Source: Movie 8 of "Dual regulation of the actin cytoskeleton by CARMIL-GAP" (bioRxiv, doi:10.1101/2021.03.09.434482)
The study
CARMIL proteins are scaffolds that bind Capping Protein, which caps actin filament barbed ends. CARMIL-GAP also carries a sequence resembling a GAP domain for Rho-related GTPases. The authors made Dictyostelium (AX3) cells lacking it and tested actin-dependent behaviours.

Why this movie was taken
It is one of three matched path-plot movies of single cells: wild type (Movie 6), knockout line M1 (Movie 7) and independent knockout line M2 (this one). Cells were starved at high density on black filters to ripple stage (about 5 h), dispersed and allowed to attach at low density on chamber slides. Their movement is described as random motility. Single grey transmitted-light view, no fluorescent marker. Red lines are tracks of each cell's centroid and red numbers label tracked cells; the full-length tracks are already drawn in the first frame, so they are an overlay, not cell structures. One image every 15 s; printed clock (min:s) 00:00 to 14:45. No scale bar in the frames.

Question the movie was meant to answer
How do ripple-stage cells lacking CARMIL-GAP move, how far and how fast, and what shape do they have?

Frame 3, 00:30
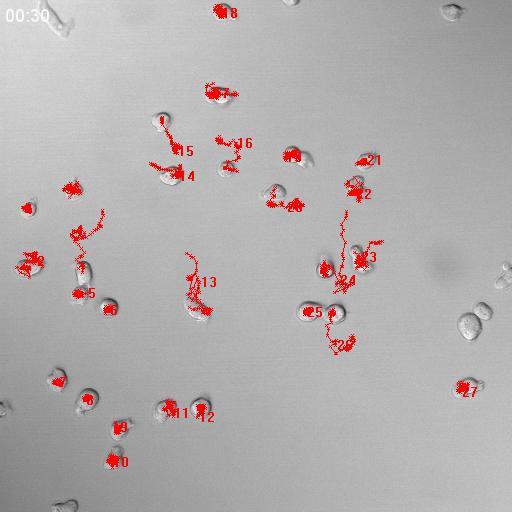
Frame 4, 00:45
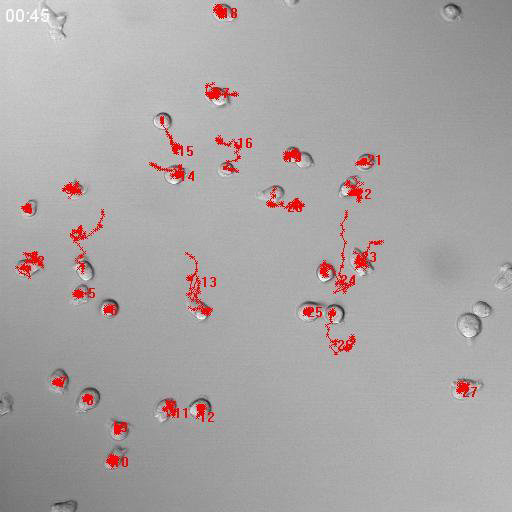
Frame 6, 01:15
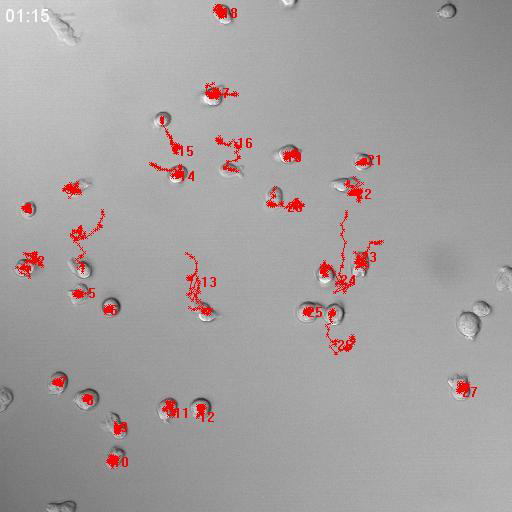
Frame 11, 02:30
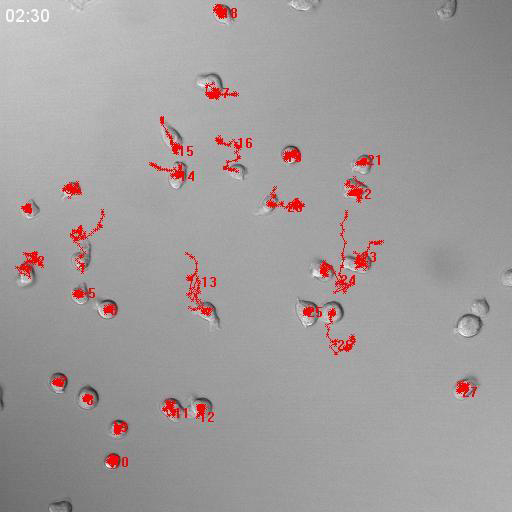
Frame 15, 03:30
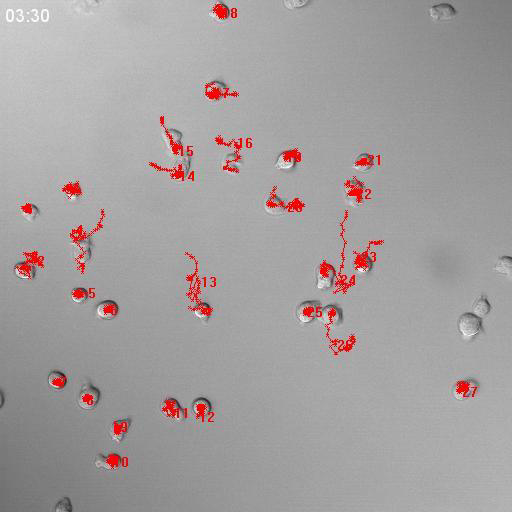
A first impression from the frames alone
A cell that stays put flips its front between two roughly opposite flanks, as if polarity oscillates on a fixed axis. Frames: cell 19 protrudes on its right flank at 00:30-00:45, left at 01:15-02:00, lower left at 03:30-03:45, right or upper right at 04:30-05:15, lower left or below at 05:45-08:30, right or upper right at 08:45-12:30, then lower left at 13:00-14:15. Round intervals separate some flips (02:30-03:15, 04:00). The body stays in one knot, and most lobes lie on one axis rather than scattered round the cortex. Known: oscillating and rotating active-Rac1 domains occur in vegetative Dictyostelium. Inference: losing a candidate Rho-family GAP could leave two competing Rac domains, neither of which is finally switched off. Later dwell times look longer, but there are too few flips to call that a trend.

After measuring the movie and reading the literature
One stalled amoeba swaps its front end-for-end
One amoeba lacking CARMIL-GAP (1 of 29 measured mutant cells) stays in place and puts out lobes on one side and then the other, without a regular beat; similar shape switching is known in amoebae that have the gene, and whether the missing gene matters could not be tested.

Whether the missing gene causes this behaviour could not be tested. The wild-type movie has no isolated stationary cell among those I viewed, and there is no Rac reporter. What follows is about knockout cells only, and the clear behaviour is one cell of 29 measured.

Cell 19 in the M2 movie does keep its body in place while sending lobes out on opposite sides: right for the first minute, left until 2:00, round, lower left at 3:15-3:45, right at 4:15-5:15, left or lower left to 8:30, right to 12:45, then left, with a simultaneous top lobe for about a minute.

On segmented outlines the lobes cluster on one axis: second harmonic 0.72, first harmonic 0.16, 98% of lobe frames within 45 degrees of the axis, at five segmentation settings. Random rotation of episodes gives p 0.004; corrected for 29 cells it is about 0.1, and the cell was chosen by eye. The axis differs from the weak pooled lean of all lobes.

"Oscillates" is too strong. Runs last about one to four minutes, the autocorrelation has a trough at 3 min and no meaningful return peak, and five changes of side in six transitions could come from a coin (p 0.11). At 8:45-12:45 the lobe swings by about 75 degrees.

Across 29 knockout cells, three are nominally axial against about 1.5 expected; one is one-sided and one is a mostly round cell touching a neighbour. Hence 1 of 12 M2 cells and 0 of 17 M1 cells flip convincingly. One result goes the other way: pooled cells keep a weak memory of axis at 3-4 minutes (p 0.01-0.02; p 0.013 at 3 min without cell 19), gone by 5 minutes and nominal in M2 only. Normal pseudopod memory or static outline bias could give this, so it does not identify a Rac defect. Fronts also do switch off: the cell is lobe-free at 2:15-3:00.

The source paper plots speed and roundness and shows this cell only as a compact track (Figure 7). Figures 6, S5 and S6 and the text passages contain no analysis of protrusion direction.

Ordered elongation, rotation and oscillation of shape, period 2.5-3.5 min, is known in wild-type starved and vegetative cells (PMC2581918), and active Rac1 passes between opposite sides in vegetative cells (PMC11658709). Most likely this is one irregular example of that known behaviour; the link is inference. Needed next: lobe-direction statistics in isolated, immobilised wild-type, knockout and GAP-dead rescue cells.

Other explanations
(1) Random lobe placement, cell 19 being the extreme of 29: corrected p about 0.1, side alternation coin p 0.11. Against: robust at five settings; second harmonic 0.72. About 0.27. (2) Loss of CARMIL-GAP leaves two competing Rac domains. Cause untested. Against it: 26 of 29 knockout cells have no significant axis and only 1 of 29 clearly flips; fronts do shut off (lobe-free round frames 2:15-3:00). For it, and against my reading: axial counts slightly exceed chance (3 of 29 against 1.5; 9-23% of cells across settings), and the pooled cells carry short axial memory, mean cos(2 x angle change) 0.17 at 3 min (p 0.010) and 0.13 at 4 min (p 0.017), still 0.15 (p 0.013) at 3 min without cell 19. It is gone at 5 and 7 min, is nominal in M2 only (p 0.033; M1 p 0.12), is not corrected for several lags, could reflect pseudopod memory or static outline bias, and has no wild-type comparison. About 0.06. (3) Adhesion geometry or substrate fixing body and axis: nothing visible, not excluded. About 0.06. (4) Imaging artefact: lobes are plain by eye; pooled lobe axis 64-71 deg with R2 only 0.06-0.11, not 16 deg. About 0.01.

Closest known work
Nearest: PMC2581918 (Maeda 2008; opened, passages): wild-type starved and vegetative cells show elongation, rotation and oscillation of shape; nearly 70% ordered, 2.5-3.5 min period. Same: spontaneous recurrent re-extension without cue. Differs: wild type, regular period, 1 s frames, re-extension at an angle/perpendicular to the long axis. PMC11658709 (Sostar 2024; opened, passages): active Rac1 oscillates between opposite sides in vegetative cells, mean periods 140-160 s. Same: opposite-side exchange with two-sided intermediate. Differs: fluorescent Rac1 domain, vegetative, not this mutant. PMC2668753 (opened, passages): de novo pseudopods in nearly random directions; no fixed axis. PMC8666840 (opened, passages): its oscillatory mode spreads over the whole perimeter. PMC6926487 (abstract only): WASP loss puts active Rac at the rear. PMC9270954 (opened, passages): source paper. Left as new: only one irregular example in a starved CARMIL-GAP-null cell.

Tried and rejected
First crop showed cell 20, not cell 19; corrected in a check. Green-channel segmentation too loose because of chroma smear; replaced by luminance with overlay masked. First per-cell test let neighbours and tracks into some windows; repeated with each pixel assigned to the nearest cell and five settings. M1 cell 13 looked axial in a check (p 0.007) but is not at the corrected main setting. M2 cell 25 is axial only because its lobes are one-sided. M1 cell 22 scores axial at several settings, but is mostly round beside a neighbour. M2 cell 21 scored axial at one setting only. Wild-type cells 3, 9 and 22 rejected as controls after viewing. An automatic search for stationary wild-type cells returned mainly places along tracks, including overlay residue, and was not usable as a control. My first draft called axial memory weak or absent across knockout cells; a check corrects this to weak but nominally present at 3-4 min and absent by 5 min.

